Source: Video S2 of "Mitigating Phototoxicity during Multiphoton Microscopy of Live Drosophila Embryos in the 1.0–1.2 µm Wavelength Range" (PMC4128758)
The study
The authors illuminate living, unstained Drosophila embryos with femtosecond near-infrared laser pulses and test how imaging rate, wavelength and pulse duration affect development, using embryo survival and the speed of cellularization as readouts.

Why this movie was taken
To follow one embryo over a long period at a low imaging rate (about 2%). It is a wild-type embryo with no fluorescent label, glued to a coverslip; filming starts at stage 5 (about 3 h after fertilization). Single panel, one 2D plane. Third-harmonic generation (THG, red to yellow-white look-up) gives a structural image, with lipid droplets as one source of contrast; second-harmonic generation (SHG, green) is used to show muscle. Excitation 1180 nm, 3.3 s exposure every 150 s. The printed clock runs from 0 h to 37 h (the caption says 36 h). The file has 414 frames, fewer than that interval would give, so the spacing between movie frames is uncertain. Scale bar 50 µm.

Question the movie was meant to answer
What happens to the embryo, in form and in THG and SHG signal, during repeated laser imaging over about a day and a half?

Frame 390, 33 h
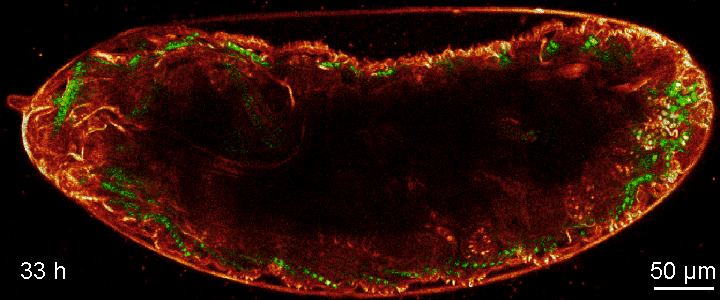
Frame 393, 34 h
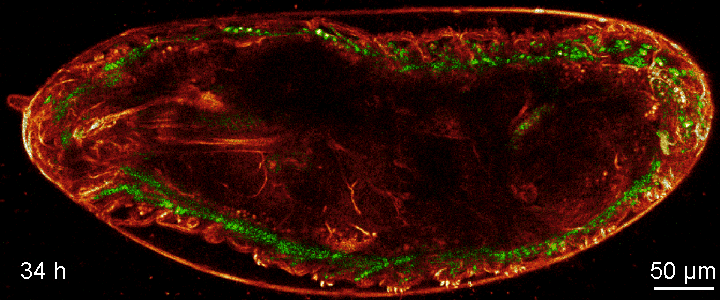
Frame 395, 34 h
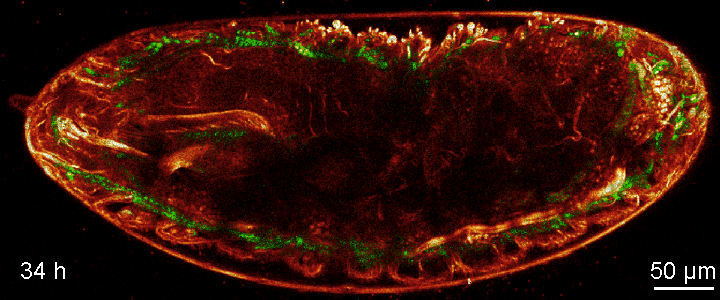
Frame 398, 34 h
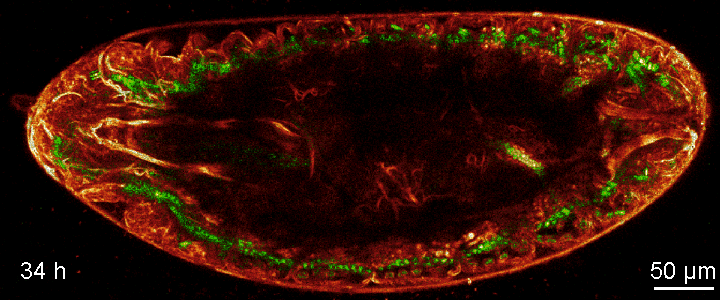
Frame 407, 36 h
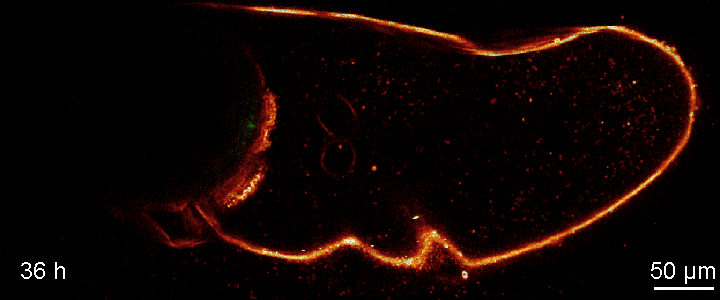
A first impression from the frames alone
Rod- and arch-shaped bodies give SHG and THG together, unlike muscle; possibly filled Malpighian tubules. Frames: several compact posterior bodies have a smooth, finely speckled texture with SHG and THG in the same pixels. Nearby body-wall muscle is beaded and mostly SHG only, and tracheae are bright in THG with little SHG. The bodies change place and shape as the larva moves, and one plane cannot show whether they are the same object. My earlier note guessed hindgut muscle, but the lack of beading and the overlapping signals fit that poorly. Established knowledge: Malpighian tubules sit in this region as long bent tubes and begin to collect urate-rich, optically active deposits late in embryogenesis. Inference: these may be tubule segments filled with crystals or with a broadly fluorescent content that enters both channels. If so, label-free imaging would be reporting the start of excretion, perhaps enhanced because the larva stayed enclosed for so long.

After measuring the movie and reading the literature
Smooth tail tubes glow in two laser signals
In one fly larva close to hatching, smooth tube-like pieces about 7 micrometres wide near the tail give two laser-generated signals at once; they may be kidney tubules filling with waste or parts of the hindgut and its muscle, and this movie cannot tell which.

What these bodies are has not been tested: there is no reporter, spectrum or polarisation series, and the one test possible here, for muscle banding, recovered it in only 1 of 7 muscle controls. What follows is one larva in one plane.

Close to hatching, the larva's posterior interior contains short, smooth-looking bodies that appear yellow because the THG (red-yellow) and SHG (green) channels overlap. They are really in the movie, but the first reader's group has to be split.

The rods and tail arch resemble each other: 7 of 8 scored views are 83-93% mixed colour, and the eighth (339) is 38%. That share alone does not separate them from muscle, where two regions score 69% and 91%. The red level does: 150-177 in 6 of 6 rod segments, 51-87 in 7 of 7 muscle segments, with similar green. Their smoothness and red-green correlation also match trachea. The core is about 7 um wide, with a THG sheath visible in 2 of 6 profiles. The tail-side rod recurs from about frame 339 (25 h), the deeper rod from 348, and a long bent strand appears at 399. Before frame 310 the detector finds only the egg covering; later it also finds mixed patches at the head and anterior back, so mixed colour is not unique to the tail.

The dorsal horseshoe is different in 3 of 3 views. Its colour mix is in or just above the range of gas-filled trachea, and it lies near an earlier tracheal bend. Trachea is probable, by inference.

What are the rods? Uric acid is known to precipitate in Malpighian tubules before embryogenesis ends, so tubules are a fair candidate. Hindgut or rectum with visceral muscle fits at least as well. The signal balance is not constant: the tail body is yellow at 402 but mostly green at 404 and in published Fig 4C, which suggests muscle or changing focus rather than a fixed crystalline signature. Uric acid is not an obvious SHG emitter (general knowledge), and no paper was found showing it. Broad fluorescence is unlikely, since the filters bracket the harmonics.

The coarse palette exaggerates smoothness. The paper says SHG outlines muscle and does not mention these bodies, though an unlabelled green block is visible in Fig 4C. The other movies are the wrong stage. The overlap is real and uncommented; excretion onset is possible, not shown.

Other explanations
1. Malpighian tubules with urate in the lumen (about 30%; lowered because the signal balance is not constant).
For: smooth bent tubes, about 7 um core; THG shoulders in 2 of 6 profiles; more than one segment in a plane; found late, from about 25 h; tubules are known to precipitate uric acid before embryogenesis ends.
Against: SHG/THG balance varies; organ identity and urate untested; no paper found showing SHG from insect urate; anhydrous uric acid is, from general knowledge, centrosymmetric, predicting weak bulk SHG.

2. Trachea. Likely for the horseshoe (about 65%): colour mix and position. Less likely for the rods (about 10%): few THG-only or pale pixels, though their smoothness and R-G correlation match trachea.

3. Body-wall or other muscle cut obliquely (about 15% for rods). SHG fits and the tail body is nearly SHG-only at 404; the strong THG at other times does not fit.

4. Broad fluorescence in both channels (about 3%). Filters 590/20 and 390/40 at 1180 nm bracket the harmonics (590, 393 nm); a fluorophore filling both is implausible (inference).

5. Palette/compositing artefact for the whole finding (about 2%). It coarsens colours, but mixed blobs are absent before frame 310 except on the egg covering.

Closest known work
Nearest opened: PMC2789252 (by keyword), a review of the fly renal system. Excretion starts before the end of embryogenesis and is first visible as uric acid precipitating in the tubule lumen, shown at stage 17 in polarised light. Same: the biological event proposed. Differs: tubules identified, no SHG/THG. Its figure was not seen. What would be left as new is only the SHG+THG appearance in a living unstained larva, and only if the rods are tubules.

PMC3898071 (opened by keyword): looped tubules in stereotyped positions; urate crystals in the lumen at the end of embryogenesis. No harmonic imaging.

Search listings only, not opened: PMC4736026 (tracheal gas filling before hatching); PMC3225396 (SHG and THG of intact muscle); PMC7847673 and PMC11128648 (urate crystals by stimulated Raman scattering).

No paper found showing SHG plus THG from insect tubules or urate; the search was limited to PubMed Central titles and abstracts.

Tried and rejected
- Additive unmixing: large residuals on pale colours and unreliable correlations (rod regions r -0.33 to -0.02, which went against overlap); set aside as the fit failed on these colours, in favour of raw R/G and palette classes.
- Fourier periodicity: peaks weak or at the band edge, some control lines missed the muscle; not used.
- Shear-corrected striation test: 0 of 8 rod views, but only 1 of 7 muscle controls; does not count.
- Olive share as a test against muscle: rejected, since muscle regions score 69% and 91%.
- All four bodies as one class: rejected; horseshoe differs from rods.
- Broad fluorescence: unlikely from filter bands.
- Repeated frames at 330-407: differences 9.8-25.9, no duplicates.
- Other movies: wrong stage (S1 by caption).

